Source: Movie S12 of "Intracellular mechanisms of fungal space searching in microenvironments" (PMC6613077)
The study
The authors grow the filamentous fungus Neurospora crassa in transparent PDMS (silicone) microfluidic devices and use time-lapse live-cell imaging to ask how hyphae grow and branch when their surroundings constrain them, compared with open agar or large chambers.

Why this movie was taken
It belongs to the experiments on tightly constraining geometries, in which hyphae grow through long, straight channels that are narrower than the hyphal diameter and have no side openings. The study used a strain with GFP-tagged microtubules, but this movie is a single greyscale transmitted-light panel with no fluorescent marker shown, so it reports the outline and texture of the hyphae and the device walls. The parallel bars are PDMS walls with the narrow channels between them; the wide open areas are chambers. The field of view is not fixed: the channels lie at the right in the first frame and at the left in the last. There are 22 frames; the frame interval is not stated. Scale bar 20 µm.

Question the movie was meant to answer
How do hyphae grow, and where and when, if at all, do they branch, in relation to tight channels without side openings?

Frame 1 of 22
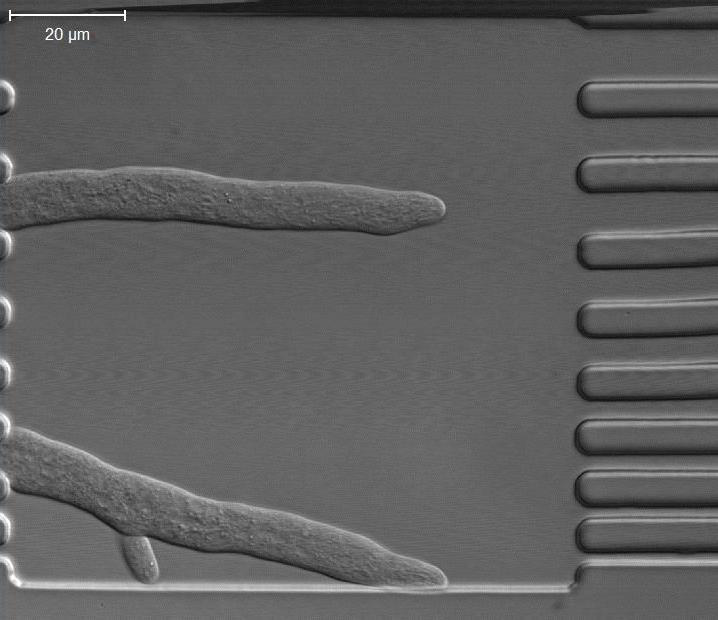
Two Neurospora crassa hyphae are crossing an open chamber toward a row of tight channels. Each hypha is a walled tube that elongates at its apex: in this species, microtubules and actin-based transport supply wall-building vesicles to the Spitzenkörper, an apical vesicle cluster that focuses secretion, while turgor pressure expands the soft new wall. A lateral branch requires a second polarised growth site to be established behind the apex. The experiment asks whether squeezing the tube below its natural diameter, with no side openings, alters growth or when and where branches arise.

Both hyphae are still unconfined ahead, about 9–10 µm wide, with tapered apices some 23 µm short of channel mouths that narrow from roughly 7 µm to under 2 µm. Both extend from gaps between pillars behind them, so they have probably already come through a constriction. The taper and granular, cytoplasm-filled interiors fit active growth, though one frame cannot show movement. The lower hypha's apex has met the chamber side wall at a shallow angle and lies along it, and it already carries a short lateral branch about 55 µm behind its tip. That branch predates contact with the channels ahead. The upper hypha has no outgrowth, only a slight bulge on one flank about 10 µm behind its tip, which may or may not mark a future branch site.

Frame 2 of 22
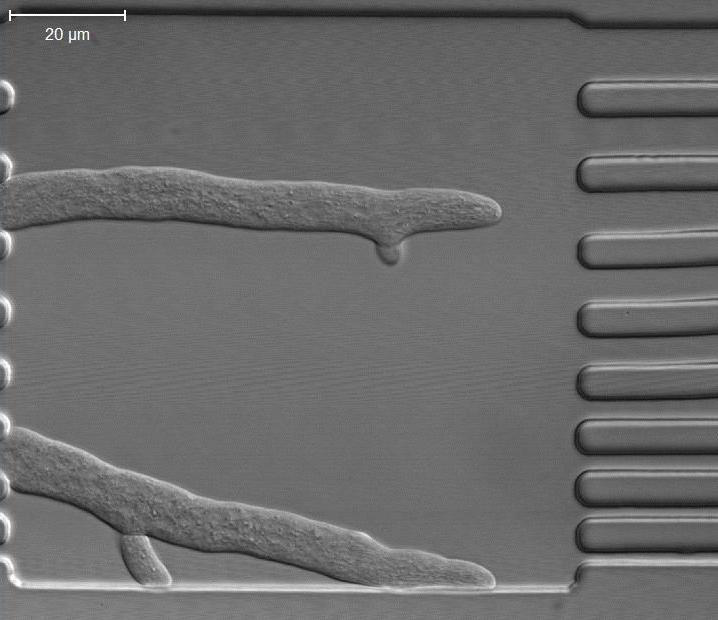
The upper hypha has established a second site of polarised growth while its main apex keeps extending, so it is now branching before it touches any channel. A blunt bud about 5 µm long projects from its flank, 19 µm behind the advanced tip, at the place where the flank already bulged slightly in frame 1, then only 10 µm behind the apex. Secretory vesicles are probably now shared between two sites. In this species a young branch first gathers endocytic patches as a cap, and a visible Spitzenkörper comes with the later switch to fast extension (PMC12387980), so the bud may not have one yet; none of this is visible here.

Over the same interval the upper apex advanced about 10 µm and the lower about 8 µm, so branching did not halt the leader. The lower apex follows the chamber wall rather than stopping, and its older branch has lengthened slightly, reached the wall and bent toward the channels. A small shoulder about 22 µm behind the lower apex could be another incipient branch, or only an irregularity in its outline.

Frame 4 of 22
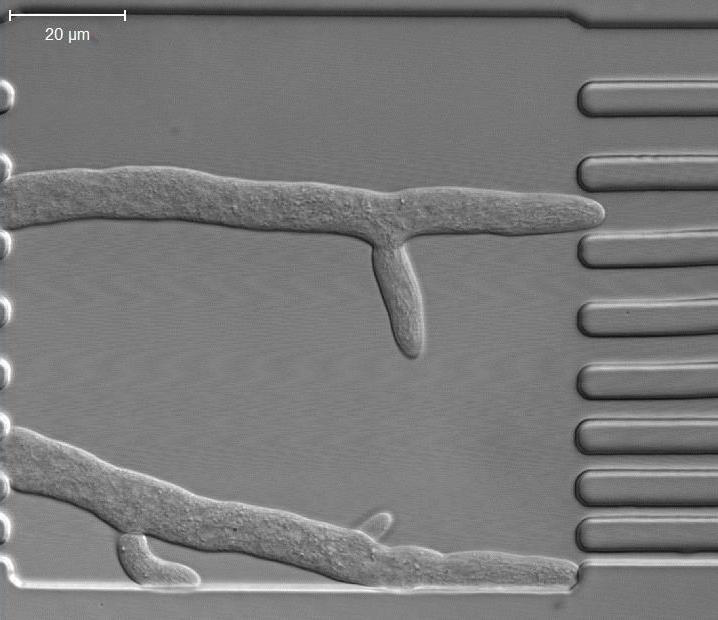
The upper hypha now sustains two growing apices at once, with little visible cost to the leader. Its bud has become a branch about 20 µm long, extending roughly 8 µm per frame, while the main apex holds about 9 µm per frame. Supply of vesicles and membrane is therefore probably sufficient for both. The tapered leading apex has just entered a channel about 7 µm wide; the broader shank behind it has yet to be tested.

The lower hypha's shoulder was indeed an incipient branch. It is now a slender outgrowth about 6 µm long, angled away from the side wall. It emerged before the parent apex reached the chamber's end wall, so that collision cannot have triggered it, though earlier side-wall contact might have contributed. The parent apex advanced about 8 then 6 µm and now presses into the corner beside the narrowest channel. The older branch creeps forward along the wall more slowly, about 2–3 µm per frame.

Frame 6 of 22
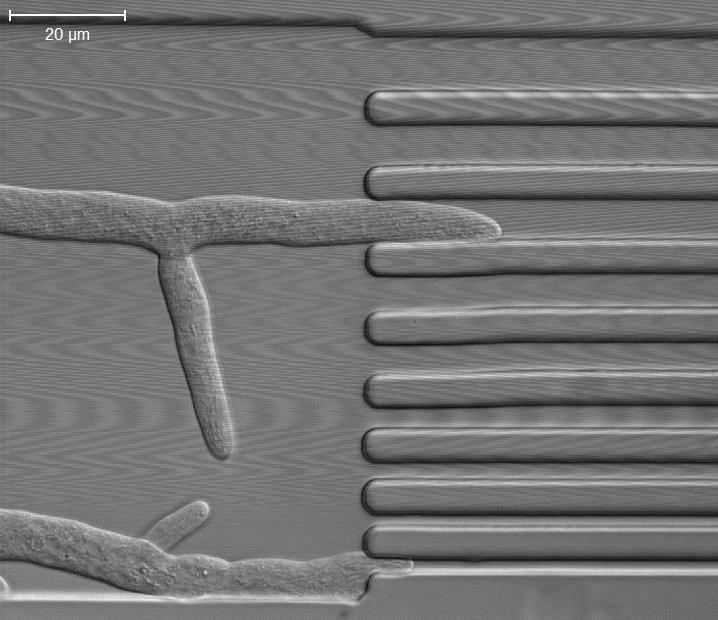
Both leading apices are now inside channels, and the tightness of the entrance sets how each one copes. The upper hypha advances about 9–10 µm per frame, as it did in the open, reaching some 23 µm inside its 7 µm channel. The shank behind its tapered tip now spans the channel wall to wall, so this mild confinement has not measurably slowed apical growth. Its branch also keeps growing about 8 µm per frame.

The lower apex gained only about 2 µm while turning out of the corner, then pushed a finger roughly 2 µm wide some 6–7 µm further into the narrowest channel. Polarised growth therefore survived severe narrowing. The tube behind the entrance widened from about 5 to 8 µm, probably because turgor expanded still-soft wall and secretion spread while forward growth was obstructed, although normal widening behind a taper could contribute.

The lower hypha's slender branch doubled to about 12 µm, but no new branch accompanied either entry.

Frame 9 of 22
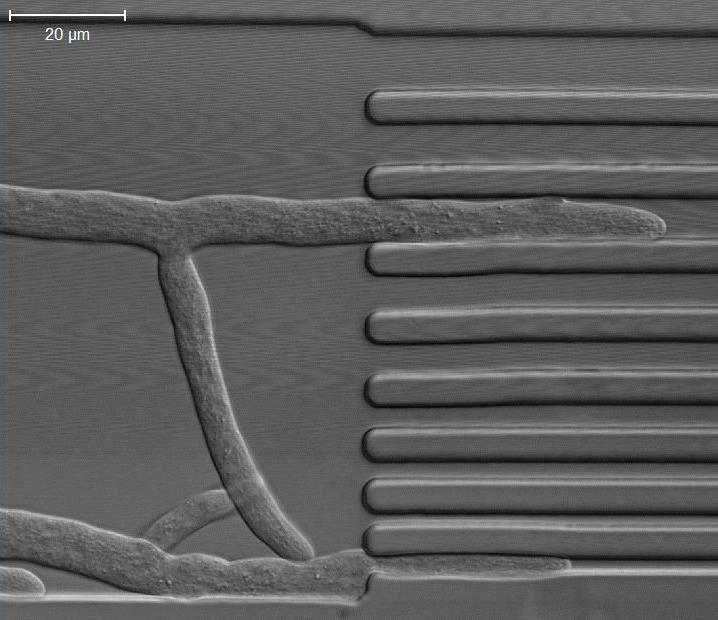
Confinement alone does not slow the lower hypha. Inside the narrowest channel its apex recovers from about 8 to 9 to 10 µm per frame, matching the upper apex at a steady 9–10 µm in its wider channel. The earlier delay therefore came mainly from turning and squeezing through the entrance, and a slim tube can still be supplied with enough vesicles and wall material. Behind its thin tip the lower tube has thickened from about 2 to 3.5 µm and bows out past the original wall line, so turgor is probably deforming the soft PDMS.

Neither hypha has branched inside its channel, after about 51 and 35 µm of confined growth. The upper hypha does bulge against one channel wall about 17–18 µm behind its apex, ending in a small sharp step. This lies at about the distance where branches started in the open, so it may be a bud that the wall flattens, or only the tube expanding unevenly against the PDMS.

In the open, the upper hypha's branch still extends 7–8 µm per frame, curving toward the lower hypha and now reaching it. The lower hypha's slender branch met that branch's flank and is not seen beyond it. Because its outline was blurred from the start, it probably lies at another depth and may be passing across unseen. Fusion cannot be judged from outlines.

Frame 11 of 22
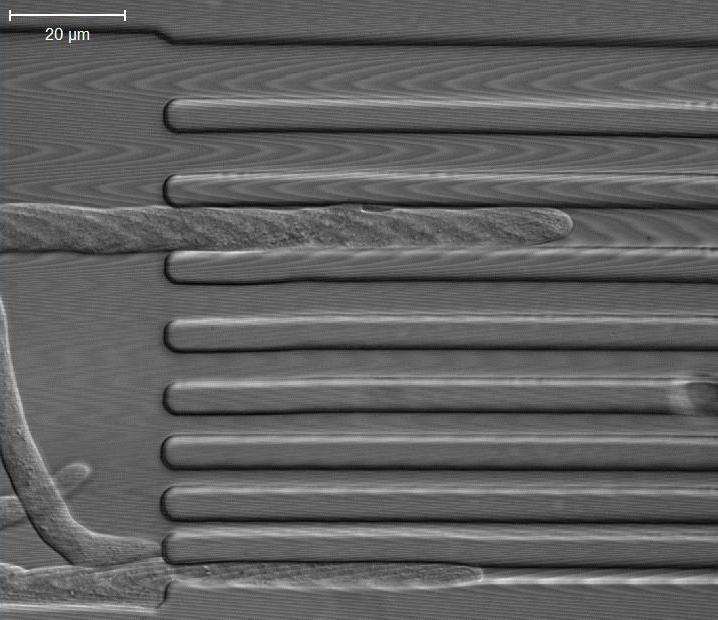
Both leaders keep apical growth at full rate deep inside their channels, each advancing about 10 µm per frame to roughly 71 and 55 µm. Even the squeezed lower tube, now about 4 µm wide behind a thinner tip, matches the wider one, so narrow confinement has not yet limited the supply of membrane and wall material. Neither has branched in its channel. The upper hypha's flank bulge stays where it formed while the apex moves on, and a shallow gap now separates the flank just ahead of it from the channel wall. It has not become a tip, which fits either a blocked bud or a patch of wall that set in that shape. The oblique bands in the upper hypha resemble the interference pattern across the device, so they cannot be read as cytoskeleton.

In the open, the upper hypha's branch met the lower hypha and turned to run alongside it, slowing to about 5 µm per frame until it reached the nearest pillar. The obstacle probably redirected its growth, with no fusion evident. The lower hypha's slender branch has emerged on the far side of the other branch, its tip slightly blurred and now about 5–6 µm past it. It therefore crossed, probably at another depth, and was not stopped by the contact.

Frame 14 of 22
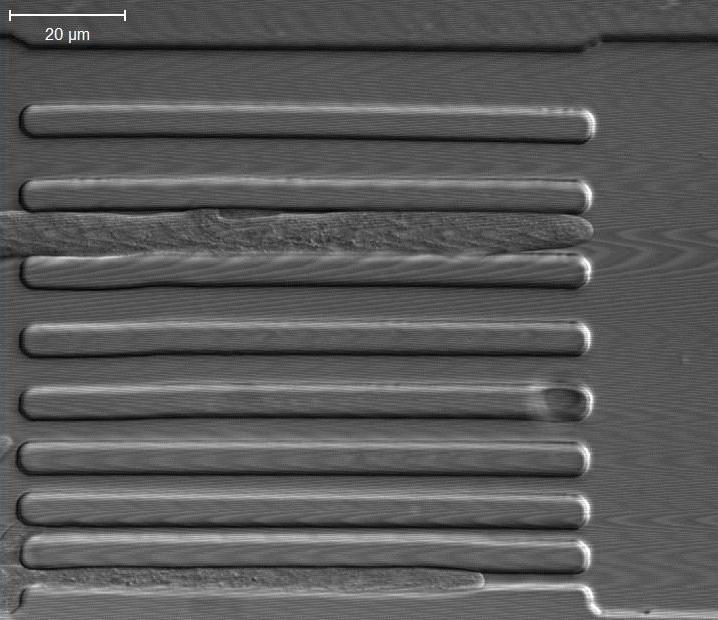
Both leaders keep extending without branching in their channels, although the tighter channel may now exact a small cost. The upper apex covers 9–10 µm per frame and is level with the channel exit after about 99 µm, still tapered and without a swollen tip. The lower apex advances 8–9 µm per frame, to about 80 µm, so it no longer quite matches its neighbour as it did earlier. Its slim tip still leads a wider tube that pushes the wall outward behind it. Work against the PDMS, or drag along it, is probably taking part of the turgor-driven expansion, but the difference is small and a limited supply of wall material could also contribute.

Behind them, the lower hypha's slender branch continues toward the channels at 4–5 µm per frame. The upper hypha's branch has met the pillar and broadened sideways against it, probably redirecting its secretion toward the neighbouring channel mouth, though only its edge remains in view.

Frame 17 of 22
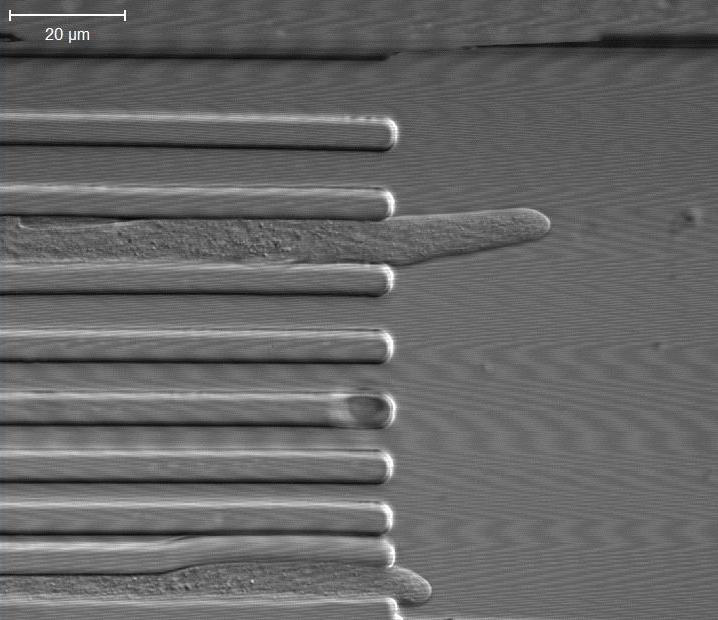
Both leaders have now left confinement as single polarised tubes, and release has not triggered branching so far. The upper apex keeps about 9 µm per frame to reach 27 µm beyond its exit, still tapered and veering gently away from the lower hypha. The lower apex holds 8 µm per frame, then gains about 9 as it emerges, where it rounds up to roughly 5 µm wide; its soft wall can probably expand again once the side load is gone.

Just before that, the distal pillar beside the lower hypha bowed abruptly within one frame and then shifted against its neighbour, letting the tube swell from about 4 to 6 µm. This strengthens the case for turgor pushing on PDMS, and the sudden onset suggests the pillar detached locally. That widening brought no immediate acceleration, so lateral squeezing of the shank was not the main limit.

Before leaving view, the slender branch entered its own channel at about 5 µm per frame, while the upper hypha's branch pushed a thin finger into the channel being pinched shut ahead.

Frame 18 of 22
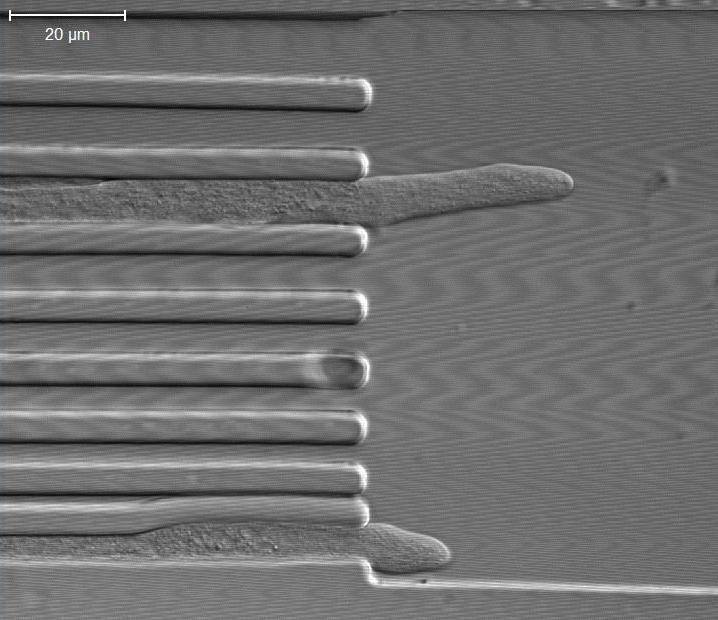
The lower hypha is regaining a broad tube now that it has left the narrowest channel, and it does so without pausing. Its apex advanced about 8 µm, to about 15 µm beyond the exit, while the stretch just outside the mouth widened from about 5–6 to 8 µm, bulging toward the side wall. Turgor is probably expanding wall that was still soft when released. The older tube still held in the channel hardly widened, either because its wall has stiffened or because the PDMS still restrains it. The persistent tapered tip argues that secretion stayed focused at the apex.

The upper apex also gained about 8 µm but turned back toward the channel axis, leaving a shallow shoulder on its outer flank about 12 µm behind the tip, which may simply record the turn. On the opposite flank, right at the channel exit, a faint out-of-focus shadow has appeared that was absent one frame earlier. It could be the start of a bud above or below the focal plane, some 35 µm behind the apex, where the hypha has just lost the support of the walls. Neither hypha shows a definite outgrowth yet.

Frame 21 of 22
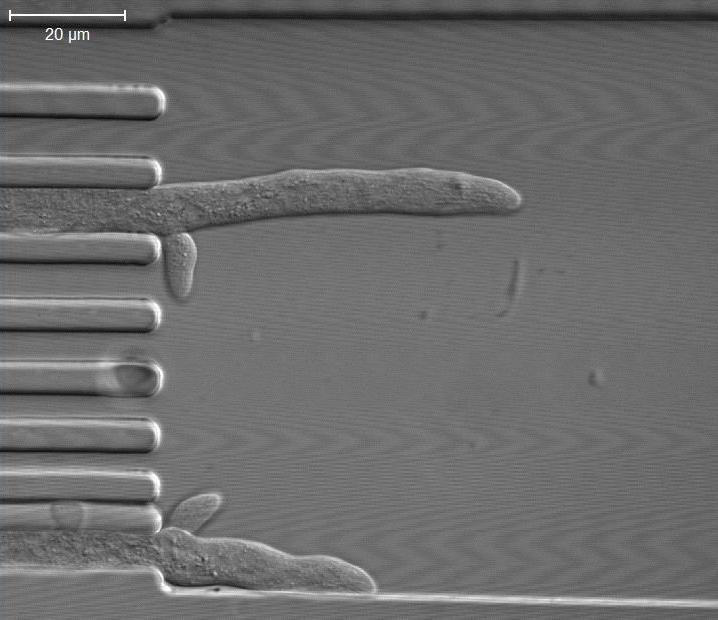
Both hyphae now branch just outside their channel exits while their leaders keep growing. Both outgrowths become clear in the same frame, 19, as a bud on the upper hypha when its apex is about 45 µm beyond the exit and a nub on the lower when its apex is only about 23 µm out. Both arise within roughly 4 µm of an exit, so branch position seems tied to release from confinement rather than a fixed distance behind the apex, though two hyphae cannot prove it and a shared trigger at that moment is also possible. Secretion accumulating behind the apex, or wall yielding where support ends, could set the site. Each outgrowth reaches about 10–11 µm; the lower one's join is unclear, probably lying at another depth.

The leaders still advance about 9 and 8 µm per frame. The upper flank shoulder stayed in place without budding, so it probably just recorded the turn. A rounded, blurred outline also appears at frame 19 within the detached pillar, about 15 µm short of the exit. It starts at the edge of the lower hypha, spans the pillar by frame 20 and is still widening, to about 5–6 µm. It is probably the lower hypha pushing a bulge or side outgrowth under the loosened PDMS, which would be lateral growth inside the channel where the wall has given way.

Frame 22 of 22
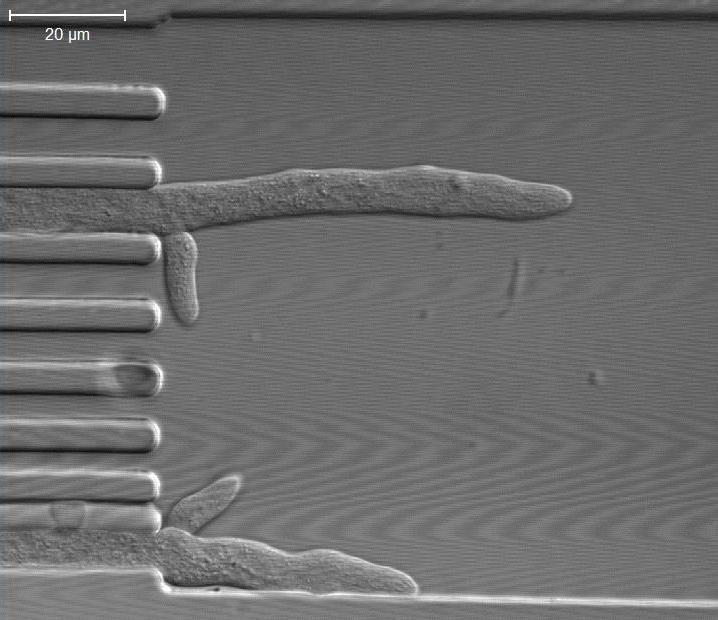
Both new branches are now established tips, and each hypha feeds two growing apices while its leader continues. The branches gained about 4–5 µm, reaching roughly 15 µm long and filled with granular cytoplasm. They extend at around half the leaders' rate, probably because a young apex captures fewer secretory vesicles; young branches of this species also start slowly elsewhere and speed up once endocytosis is organised in a collar behind the tip (PMC12387980). The upper leader still advances about 9 µm, so its branch costs it nothing measurable. The lower leader advances about 7 µm along the side wall; wall contact or a shared supply could explain that small drop.

The branches head into open space, the upper nearly perpendicular to its parent and the lower obliquely away from the wall, where the join remains hidden. The rounded outline in the detached pillar has widened only slightly further, to about 6 µm, so it is probably still expanding but is boxed in by the next pillar and has not become an elongating tip.

Overall, tight confinement did not stop polarised growth, and no definite branch formed while the channel walls held. Branches arose before entry and just beyond the exits, and the one probable in-channel outgrowth appeared only after its pillar had come loose, though two hyphae cannot establish cause.

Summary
Two *N. crassa* hyphae elongate at their apices, where turgor expands soft new wall and, in this species, the Spitzenkörper focuses vesicle secretion. Here only outlines and texture are visible. In the open chamber (frames 1–4), both leaders mostly advance about 8–10 µm per frame, and both hyphae already branch. The upper leader enters a channel about 7 µm wide by frame 4 and keeps its speed. The lower nearly stalls at the narrowest mouth, then squeezes in as a finger about 2 µm wide by frame 6. It recovers to about 10 µm per frame by frames 9–11, later slipping to 8–9, while its tube thickens and pushes the PDMS aside. Neither shows a definite branch while its channel walls hold. The upper leader reaches the exit at frame 14; both are out by frame 17, after a pillar beside the lower hypha has shifted. Outside, the lower tube widens again (frame 18), and in frame 19 outgrowths become clear beside both exits, reaching about 15 µm by frame 22 while the leaders continue at about 9 and 7–8 µm per frame.

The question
Tight, straight channels do not stop apical growth. Entry into the narrowest mouth costs a brief delay, after which growth is nearly normal. Branches arise in the open chamber before entry (frames 1–4) and within about 4 µm of the exits (clear from frame 19), with none definite over roughly 100 µm of confinement (frames 4–17). This suggests that channels without side openings suppress or postpone branching until release. Two in-channel features qualify it: a flank bulge on the upper hypha that never became a tip (from frame 9), and a rounded outline beside the lower hypha that appears after its pillar comes loose (frames 19–22). Both would fit branching blocked by lack of space. The movie answers partly. Growth is clear, but there are only two hyphae, no unconfined control and no time scale; the lower exit branch's join is hidden, and the confined shanks partly leave view.

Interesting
Leaders hardly slow when branches form (frames 2–6 and 19–22). Tip supply may exceed what one apex uses, or branching may release surplus. I am fairly confident of the speeds, not the cause. Imaging labelled vesicles and Spitzenkörper, and ablating a branch, would test it.

Both leaders leave confinement as single tapered tips. In rigidly narrower, 1 µm channels, *N. crassa* hyphae often stopped inside or swelled and lost polarity on exit (PMC8092280). Here the lower channel yields to about 4–6 µm, so milder squeezing may have spared the apex. Stiffer channels of graded width would test this.

The lower hypha bows the channel wall and abruptly shifts a pillar (frames 9–18). Turgor acting sideways, not only at the tip, is likely, but weak PDMS bonding could exaggerate it. The rounded outline in that pillar starts at the tube's edge and grows, so it is probably fungal, though PDMS peeling further is possible. Optical sectioning and pillars of known stiffness would separate these.

The lower tube widens just outside the exit but much less within the channel (frame 18). Wall near the apex may stay extensible while older wall sets at the channel's width; continued PDMS restraint is equally possible. I am moderately unsure. Labelling chitin and glucan, then removing confinement from older segments, would tell.

